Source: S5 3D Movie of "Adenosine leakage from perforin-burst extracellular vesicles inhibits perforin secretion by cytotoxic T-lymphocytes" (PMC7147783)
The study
The authors isolate EVs from the medium of a human breast cancer cell line (MDA-MB-231-luc-D3H2LN), grown with or without IFN-γ, ask whether perforin, a protein secreted by cytotoxic T-lymphocytes, affects them, and profile the metabolites they carry.

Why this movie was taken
It is one of several high-speed atomic force microscopy recordings of EVs with perforin. These EVs come from IFN-γ-treated cells and lie on mica in PBS at room temperature; CaCl2 and then perforin were injected into the liquid cell. The movie starts 1522 s after perforin was added. There is no fluorescent marker: a cropped 8-bit grey AFM image is redrawn in ImageJ as a single-panel 3D surface, where height represents grey value (0–255; 255 = 100 nm). X: 54 pixels = 270 nm; Y: 46 pixels = 225 nm. The matching 2D movie is described as taken at 1 frame per second and played at 10 fps; the 3D caption says only 10 fps, so the real frame interval is slightly unsure. No clock is printed.

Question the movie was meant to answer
In the presence of perforin, do the shape and height of an EV change over time, and if so, how?

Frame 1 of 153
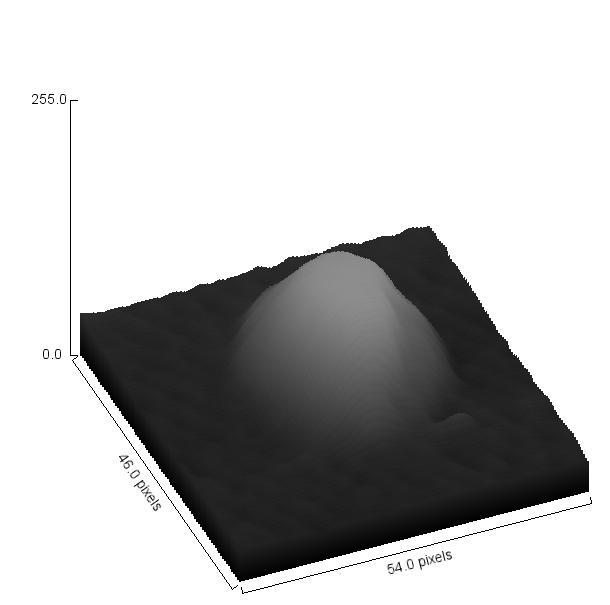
An extracellular vesicle is a lipid-bilayer sac, studded with membrane proteins and filled with cytosol-derived cargo, that a cell releases into its surroundings. This one comes from IFN-γ-treated breast cancer cells and is held on mica, where adhesion pulls it flat while membrane stiffness and trapped fluid resist. Cytotoxic T cells secrete perforin to breach target cells. In other work, its C2 domain binds membranes when Ca2+ is present, and monomers then assemble into arcs or rings that open pores roughly 15–20 nm wide. The experiment asks whether a vesicle exposed to perforin holds its shape or deforms and loses height, as it might if its membrane were breached.

About 25 minutes after perforin was added, this vesicle still stands as a single smooth dome, roughly 40 nm above the mica by its grey level and about half the field wide. It is therefore broader than tall, as expected for a soft, adhered vesicle, though the tip also broadens it. It has not collapsed into a flat bilayer patch, but no pore is resolved, so intactness cannot be judged. A faint shoulder runs down one flank, and a low bump sits beside the base, possibly protein or a membrane fragment. Earlier height loss cannot be excluded.

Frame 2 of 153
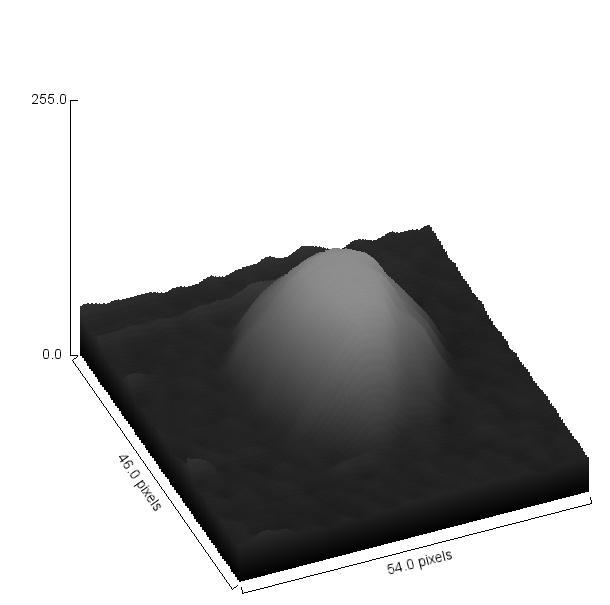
The vesicle holds its dome over this interval, roughly one second if the stated frame rate applies: the summit stays at about the same height and the base at about the same width. Its membrane and contents therefore still support it against adhesion to the mica, with no sudden collapse. That does not rule out perforin pores, because a breached membrane could keep its shape through bending stiffness and enclosed protein. The shoulder on one flank has softened, but a single change this small could be membrane fluctuation or variation between scans.

The low bump beside the base has gone, and faint bumps now appear on the mica away from the vesicle. The first bump was thus probably loosely bound material rather than a stable part of the vesicle. Such material, perhaps protein including perforin, could be binding and detaching or being pushed by the tip; height alone cannot identify it. The long, shallow step behind the vesicle is probably a scan-baseline shift, not spreading membrane.

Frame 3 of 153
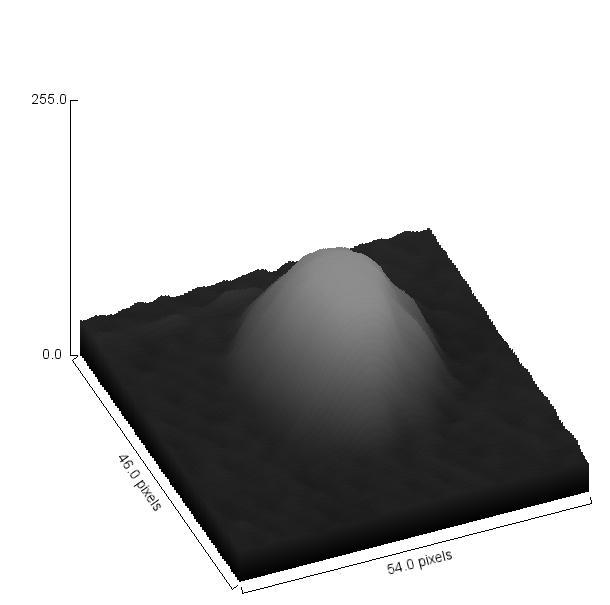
The vesicle again keeps its height and footprint, so its membrane and contents still resist flattening against the mica, with no sign of progressive deflation so far. The shoulder on its far flank, softened one frame ago, is distinct again. Its return to about the same place hints at a local feature, such as a stiffer membrane patch, a protein cluster or an attached fragment, that the tip records unevenly. Membrane fluctuation or scan noise remains possible, and nothing ties the shoulder to perforin.

The faint bumps on the mica have disappeared within one frame, which supports the idea of weakly held material that detaches or is swept along by the tip, though brief scan noise could look the same. The long step behind the vesicle has mostly faded, as a baseline shift would. A low mound remains there beside the base, possibly loose material, but it is too faint to call shed membrane.

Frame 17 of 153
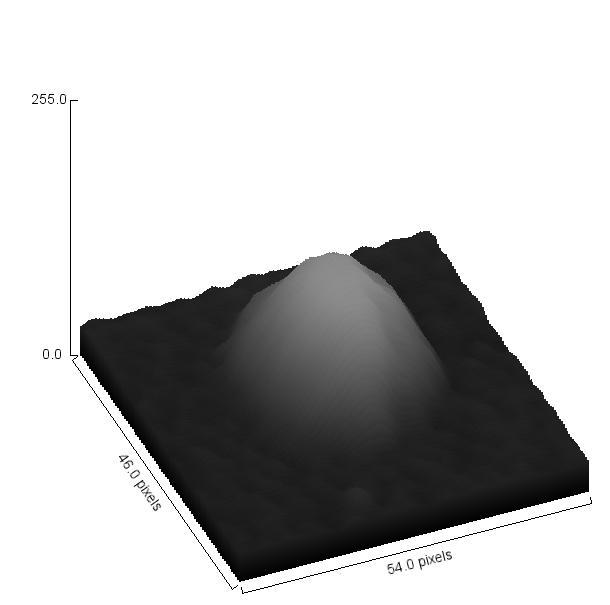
The vesicle keeps its volume and footprint broadly unchanged over these 14 frames, about 14 s at the stated rate, so its membrane and contents still hold it up against the mica. Its summit stays about 42 nm above the mica, wavering by only about 1 nm, so there is no sign of deflation.

The membrane's contour has changed modestly: a shoulder has developed on the flank opposite the earlier one and persists over the last several frames, leaving a narrower crown. A soft, fluid-filled sac can redistribute its contents like this under tip force or by shifting its contact with the mica; perforin altering the membrane is possible but not shown. The original shoulder has largely merged into the slope, which weakens my idea of a fixed local feature.

A small particle now sits on the mica in front of the vesicle, staying put longer than the earlier bumps. It could be settled protein or a membrane fragment, but its origin was not seen.

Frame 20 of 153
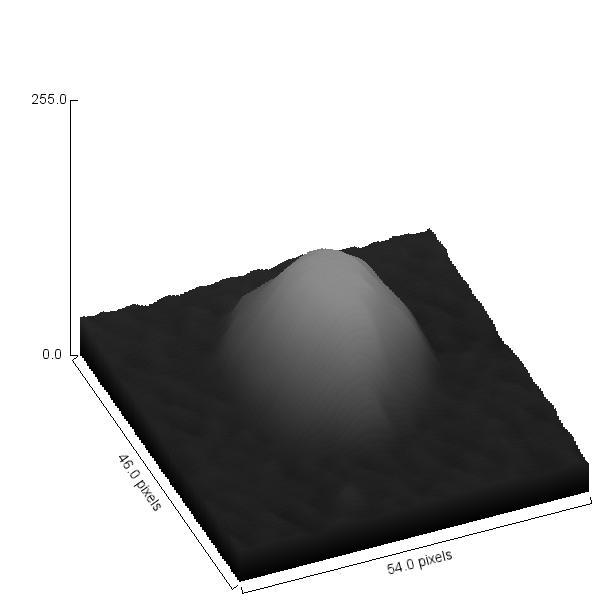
The vesicle still holds its height and volume over these three frames, about 3 s at the stated rate, so nothing indicates that its contents are escaping fast enough to deflate it. The summit remains close to 42 nm above the mica, and the small changes from scan to scan look like baseline and line noise rather than swelling or deflation.

The newer shoulder persists in every frame, sharpening and softening slightly. That makes it more likely to be a real bulge in the membrane, where enclosed fluid or cargo supports one flank, than a single-scan error. Tip force or uneven adhesion to the mica could maintain such an asymmetry, and a link to perforin remains unproven.

The vesicle and the particle in front of it shift together by only about 5 nm, which fits stage drift better than the vesicle crawling. The particle stays attached to the mica but is fainter by the end, perhaps because it is loosely bound or unevenly tracked by the tip.

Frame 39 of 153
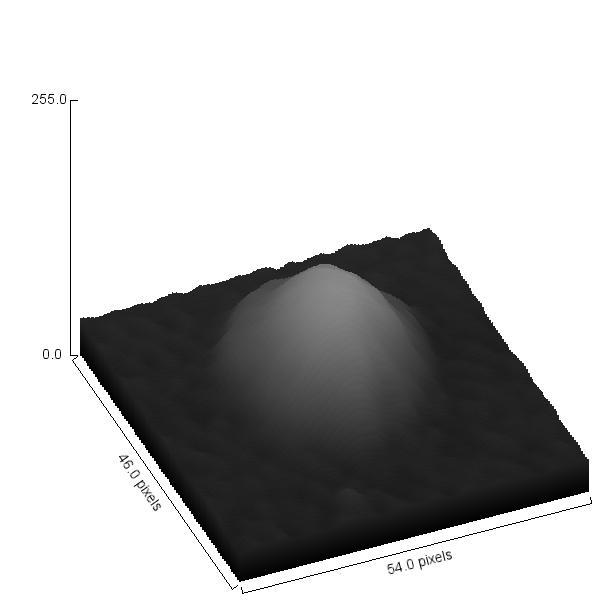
The vesicle begins to deflate at the very end of this interval. For almost all of these 19 frames, about 19 s at the stated rate, its summit holds at 41-42 nm above the mica. Over the last two frames it slips just below 40 nm, the apparent volume falls by about 5%, and the crown above 30 nm loses roughly a quarter of its area. The surrounding mica barely changes, so baseline drift is a weak explanation.

The base does not shrink; it widens very slightly, and a low rim 9-17 nm high broadens around the vesicle. The edge of the membrane is therefore being drawn down toward the mica while the centre stays tall, as expected when a sac loses some fluid and adhesion flattens its slackened margin. Leakage through a perforin-damaged membrane could do this, but so could tip compression, and most of the drop rests on the last frame shown, so it needs to persist.

The earlier shoulder flattened and returned during this interval, so I was too confident in calling it a stable bulge; a compliant membrane or uneven tip tracking fits better. The particle in front stays on the mica, evidently more firmly adsorbed than the earlier bumps.

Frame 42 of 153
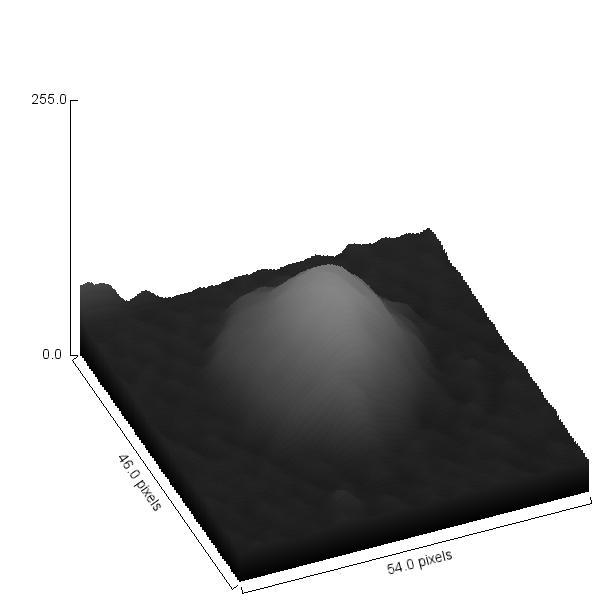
The vesicle goes on settling. Over these three frames, about 3 s at the stated rate, its summit sinks further, from about 40 to 38 nm above the mica, and its apparent volume falls by roughly another 5%. The drop was therefore not a one-scan error, but nor has it become a runaway collapse: enclosed material and membrane stiffness still resist adhesion to the mica. A partial loss of fluid through a perforin-damaged membrane would fit, as would a change in tip load.

The shoulders beside the crown stand out more sharply in the latest frame, and the tall central part keeps shrinking while the low rim around it stays broad. The membrane may be draping over uneven cargo, though the sharpest shoulders rest on one frame.

Material roughly 15 nm high appears abruptly on the mica, well away from the vesicle at the edge of the scanned area. It is confined to a single scan line and no fragment was seen leaving the vesicle, so it is probably drifting debris caught briefly by the tip or a tracking error. The particle in front remains adsorbed.

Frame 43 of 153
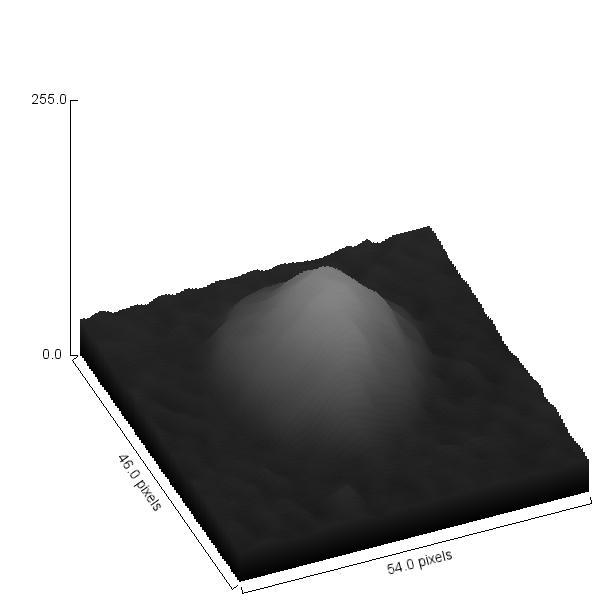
The vesicle keeps its lowered height for another frame, about 1 s at the stated rate: the summit moves by no more than about 1 nm, within the usual flicker. The earlier drop is therefore holding without accelerating, so the remaining contents and membrane stiffness still balance adhesion to the mica. Any fluid loss through perforin-damaged membrane must be too slow, or already too complete, to show as sinking here.

The shoulders that stood out one frame ago have softened into more even slopes beneath a slightly more pointed crown. That weakens my suggestion of membrane draped over uneven cargo; flexing of a soft sac under the tip, or uneven tracking, explains such quick reversals better.

The material at the edge of the scanned area vanishes completely, so it was probably loose debris or a brief tracking error; a firmly attached neighbour is now unlikely. The particle in front stays on the mica, though fainter.

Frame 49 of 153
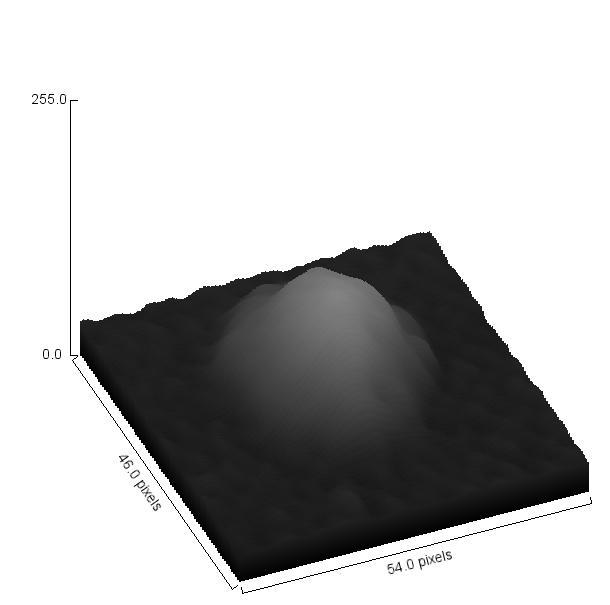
The vesicle keeps its lowered height over these six frames, about 6 s at the stated rate. Its summit wavers by about 1 nm around 37-38 nm and its apparent volume shows no trend. The earlier drop has therefore not progressed, and the remaining contents and membrane stiffness still balance adhesion to the mica. If perforin opened pores, whatever drove that loss has paused or is now too slow to see.

The membrane's outline keeps switching. It rounds into an almost even dome partway through, then a shoulder re-forms on one flank over the last few frames, and in the latest frame distinct lobes flank the crown on both sides. Because shoulders recur in similar places, a soft membrane settling around uneven cargo is again plausible, so I dismissed that idea too firmly. Variable tip contact could also produce it, and the sharpest lobes rest on one frame.

The particle in front has become barely detectable, probably displaced or poorly tracked by the tip.

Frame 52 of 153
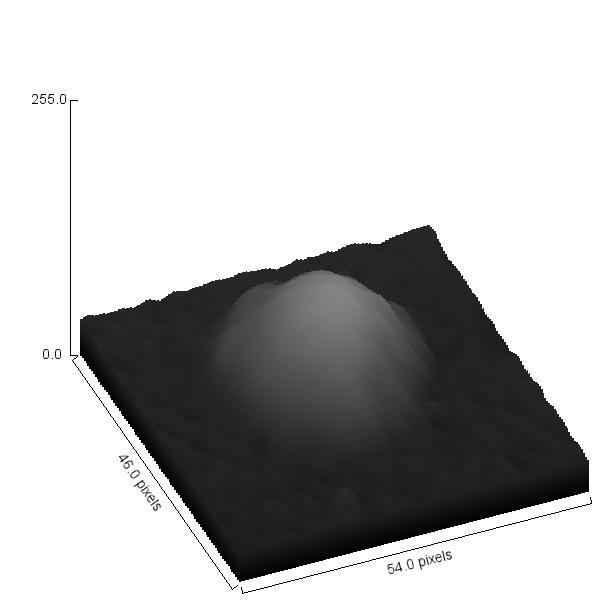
The vesicle keeps its lowered height over these three frames, about 3 s at the stated rate. Its summit stays within about 1 nm of 38 nm above the mica, so the remaining contents and membrane stiffness still balance adhesion to the mica and no new loss of volume is evident.

The crown, pointed a few seconds ago, has become broader and rounder, and the lobes on one flank merged into the slope within a frame, leaving only a faint shoulder. The lobe on the opposite flank softened, then became distinct again in the same place. That recurrence modestly favours a local feature such as uneven cargo or a differently supported membrane patch, while the rapid smoothing elsewhere fits a soft sac flexing under the tip or varying tip contact. Neither points specifically to perforin.

The particle in front is visible again at the same spot, so it was poorly tracked rather than displaced, as I had suggested it might be.

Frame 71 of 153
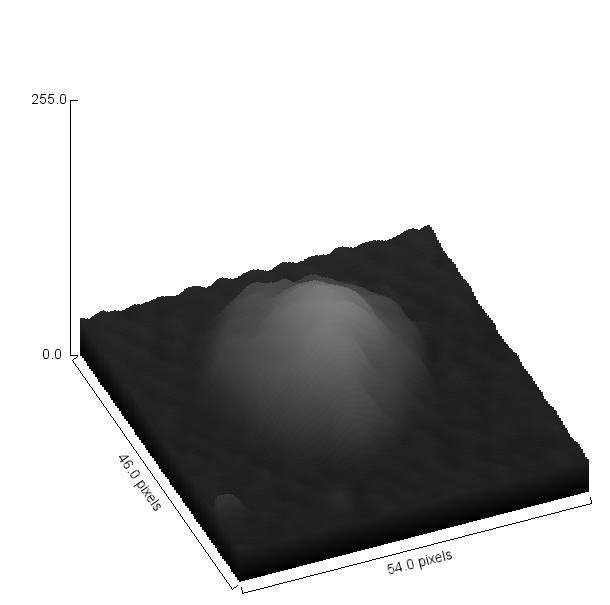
The vesicle deflates by a second small step. For most of these 19 frames, about 19 s at the stated rate, its summit stays near 37 nm above the mica; in the last two it falls by about 2 nm, the apparent volume drops by about 6%, and the crown above 30 nm loses roughly a third of its area. The base hardly spreads, so this is a partial loss, not rapid collapse.

The margin changes with it. A low rim along the rear and sides has broadened over the last several frames, and as the crown shrinks this rim comes into view behind it as a ridge. It is only about 12-16 nm high, well under half the crown's height, so it is flattened membrane rather than a second summit. A sac that has lost some fluid, with adhesion pressing its slack edge toward the mica, would look like this, and perforin leakage could contribute. Tip compression remains possible. A crease down the near slope is newer and may be fleeting, and the volume step must persist to count.

Material appears on the mica, shifts and vanishes several times along one edge, mostly on single scan lines, consistent with loose debris or tracking errors. None was seen leaving the vesicle.

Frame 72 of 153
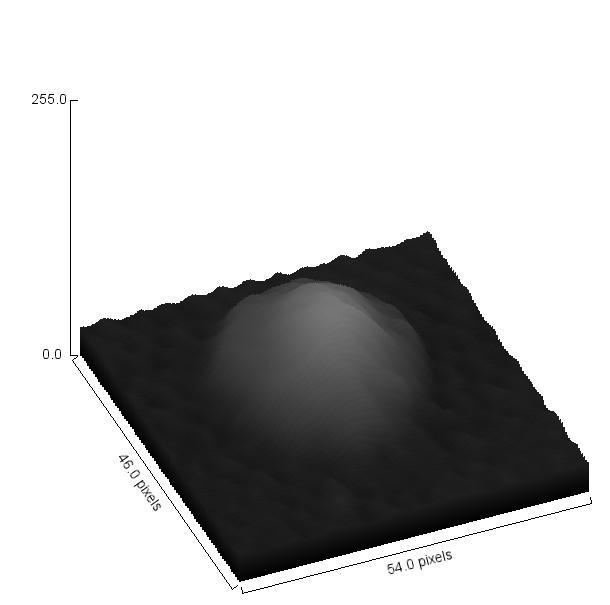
The vesicle keeps the height and volume it had after its second small loss. The summit and the mica both read about 2.5 nm lower in this frame, roughly 1 s later at the stated rate, so the shift belongs to the baseline; measured from the mica the summit is still about 35 nm high and the apparent volume has not recovered. A sac merely pressed down for one scan would have been expected to spring back, so the partial loss begins to look real, though one frame is a short test.

The fine contour does change at once. The crease down the near slope disappears, and the crown looks like a nearly even dome with a slight shoulder on one flank. That crease therefore fails the persistence test, and tip deformation or poor tracking explains it better than lasting perforin damage. The low rim behind the crown is less sharply drawn but still present, so the flattened margin outlasts the crease.

The material at the edge of the mica has vanished again, consistent with loose debris or a tracking error; the particle in front is barely detectable.

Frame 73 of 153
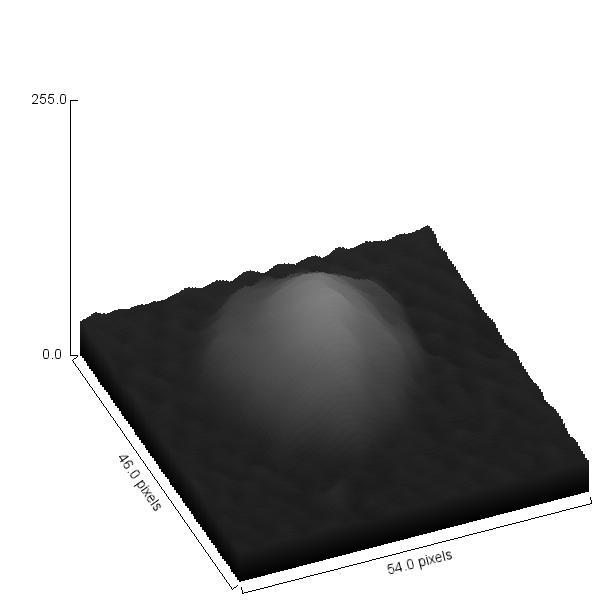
The vesicle neither gains nor loses height over this frame, about 1 s at the stated rate. Its summit reads roughly 2 nm higher, but the mica behind it rises by about the same amount, reversing the previous frame's dip. That supports reading the dip as a baseline shift, and the remaining contents and membrane stiffness still hold the sac at its lowered level.

The membrane has lost its even dome: the crown is narrower, and shoulders stand out again on both flanks, close to where earlier ones appeared. Repeated return to this form keeps alive the idea of a soft membrane over a firmer or uneven interior, perhaps cargo, but switching within one scan fits elastic flexing under the tip or uneven tracking at least as well. Perforin pores could make the sac more compliant, but nothing here shows that. A sideways shift of about 5 nm is probably drift.

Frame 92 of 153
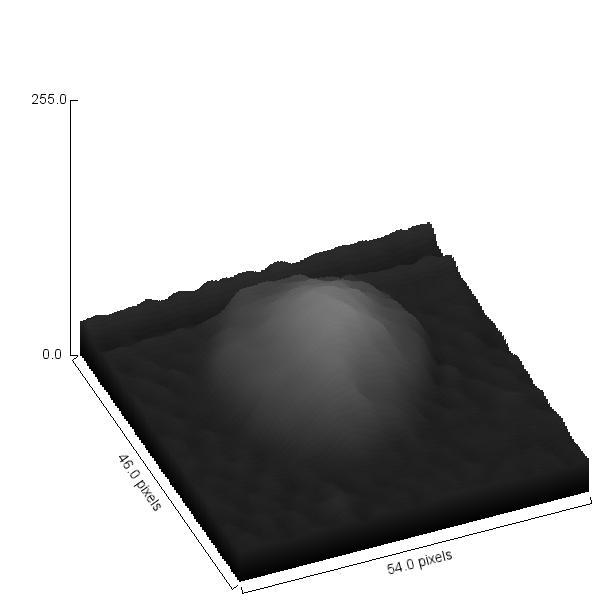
The vesicle settles a little further. Over these 19 frames, about 19 s at the stated rate, its summit drifts down from about 36 to 34 nm above the mica, with flicker of about 1 nm. Its apparent volume stays nearly constant and the footprint does not clearly spread, so this looks more like the crown flattening than a fresh loss of contents. Trapped contents and membrane stiffness still hold the sac up.

The top of the membrane has become broader and less pointed. The ridge behind the crown is present throughout the later part of the interval, though its outline shifts, and it is a low shelf about 12-16 nm high along the vesicle's rear and sides, about twice as wide as when recording began. I discounted it too firmly when it faded. A margin pressed toward the mica around a taller centre fits a sac that has lost some fluid, perhaps with firmer contents propping its middle, but repeated tip deformation could look similar and nothing identifies perforin as the cause. A shallow crease now marks one near slope.

The narrow trough behind the vesicle crosses the whole scan abruptly, so it is probably a baseline error, not membrane peeling away.

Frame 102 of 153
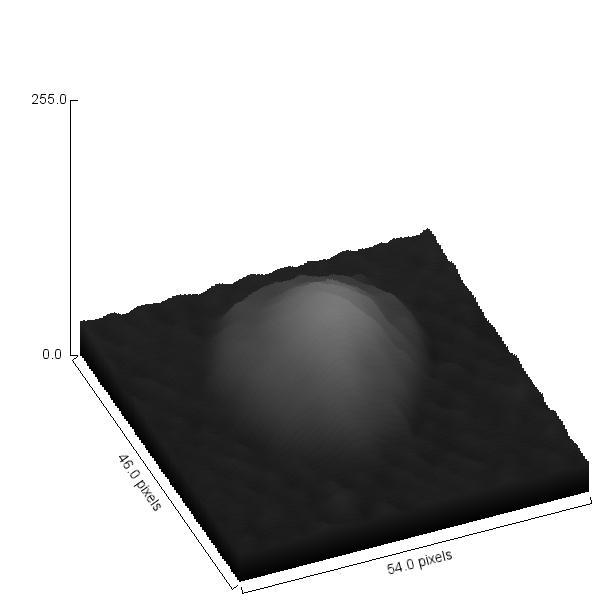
The vesicle holds its lowered height over these 10 frames, about 10 s at the stated rate. Its summit stays within about 1 nm of 34 nm and its base does not spread, so the remaining contents and membrane stiffness still balance adhesion to the mica. If perforin has opened pores, any further leakage is too slow to show here.

The upper membrane stays uneven. The near-slope crease has smoothed away. The ridge behind the crown, almost hidden early in the interval, is clear in the later frames, and by the end it continues as a ledge down one flank. The shelf that forms it keeps nearly the same width and height throughout, so the ridge comes and goes mainly as the crown's outline covers or exposes it. This lasting low margin around a taller centre strengthens the case for slack membrane pressed toward the mica, perhaps around firmer cargo, although tip deformation could help maintain it. Neither singles out perforin.

The trough behind the vesicle disappears within two frames while the membrane beside it is unaffected, which supports a baseline error.

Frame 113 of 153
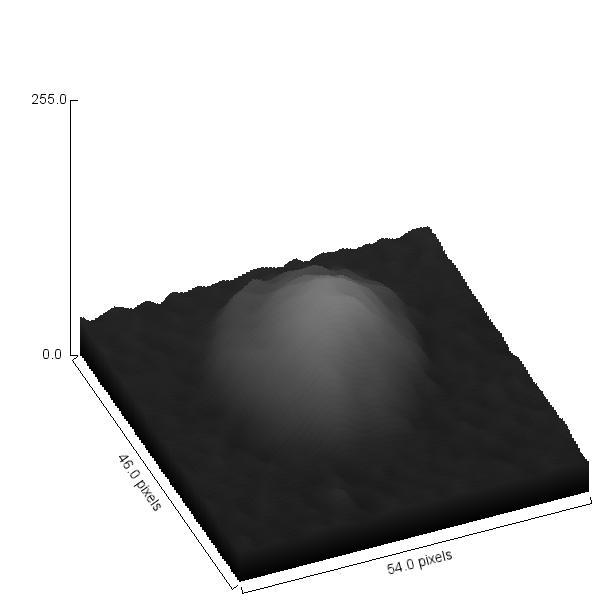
The vesicle still holds its height over these 11 frames, about 11 s at the stated rate, so the remaining contents and membrane stiffness continue to balance adhesion to the mica. Its summit wavers between about 33 and 35 nm without a trend, its apparent volume stays level and the base neither spreads nor tightens, so it is neither refilling nor deflating further.

The upper membrane keeps changing form. The crown narrows, broadens into a fairly smooth dome, then becomes lobed again; a small knob appears on one flank late in the interval and persists, softened, at the end. Behind the crown the low shelf remains in every scan, with nearly constant width and height although its edge is drawn differently each time. The stable part is thus the flattened margin, while the lobes above it come and go, which fits a compliant membrane flexing over its contents or under the tip. Perforin could have softened the sac, but no pore is resolved.

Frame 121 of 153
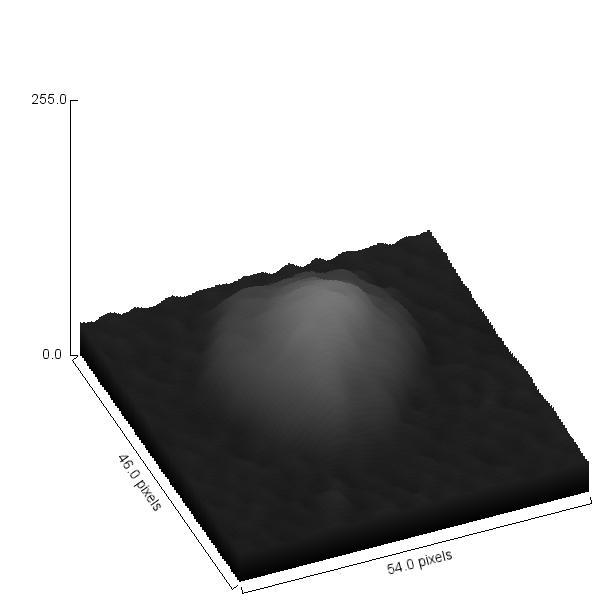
The vesicle neither deflates nor recovers height over these eight frames, about 8 s at the stated rate. Its summit ends about 1 nm lower, but the mica falls by a similar amount, so the sac's height above its support is essentially unchanged. The base does not clearly spread, and the remaining contents and membrane stiffness still balance adhesion to the mica. Any leakage through perforin pores is still too slow to show.

The small flank knob smooths away within one frame, leaving a rounded shoulder that varies, so it was not a stable bulge. The low shelf behind the crown stays throughout, and a shallow crease down one near slope recurs with varying sharpness. The shelf has now outlasted every lobe, which favours a real flattened margin, with slack membrane held near the mica around taller contents. Repeated tip deformation in the same scan direction could also maintain it, and neither feature is a pore or specific to perforin.

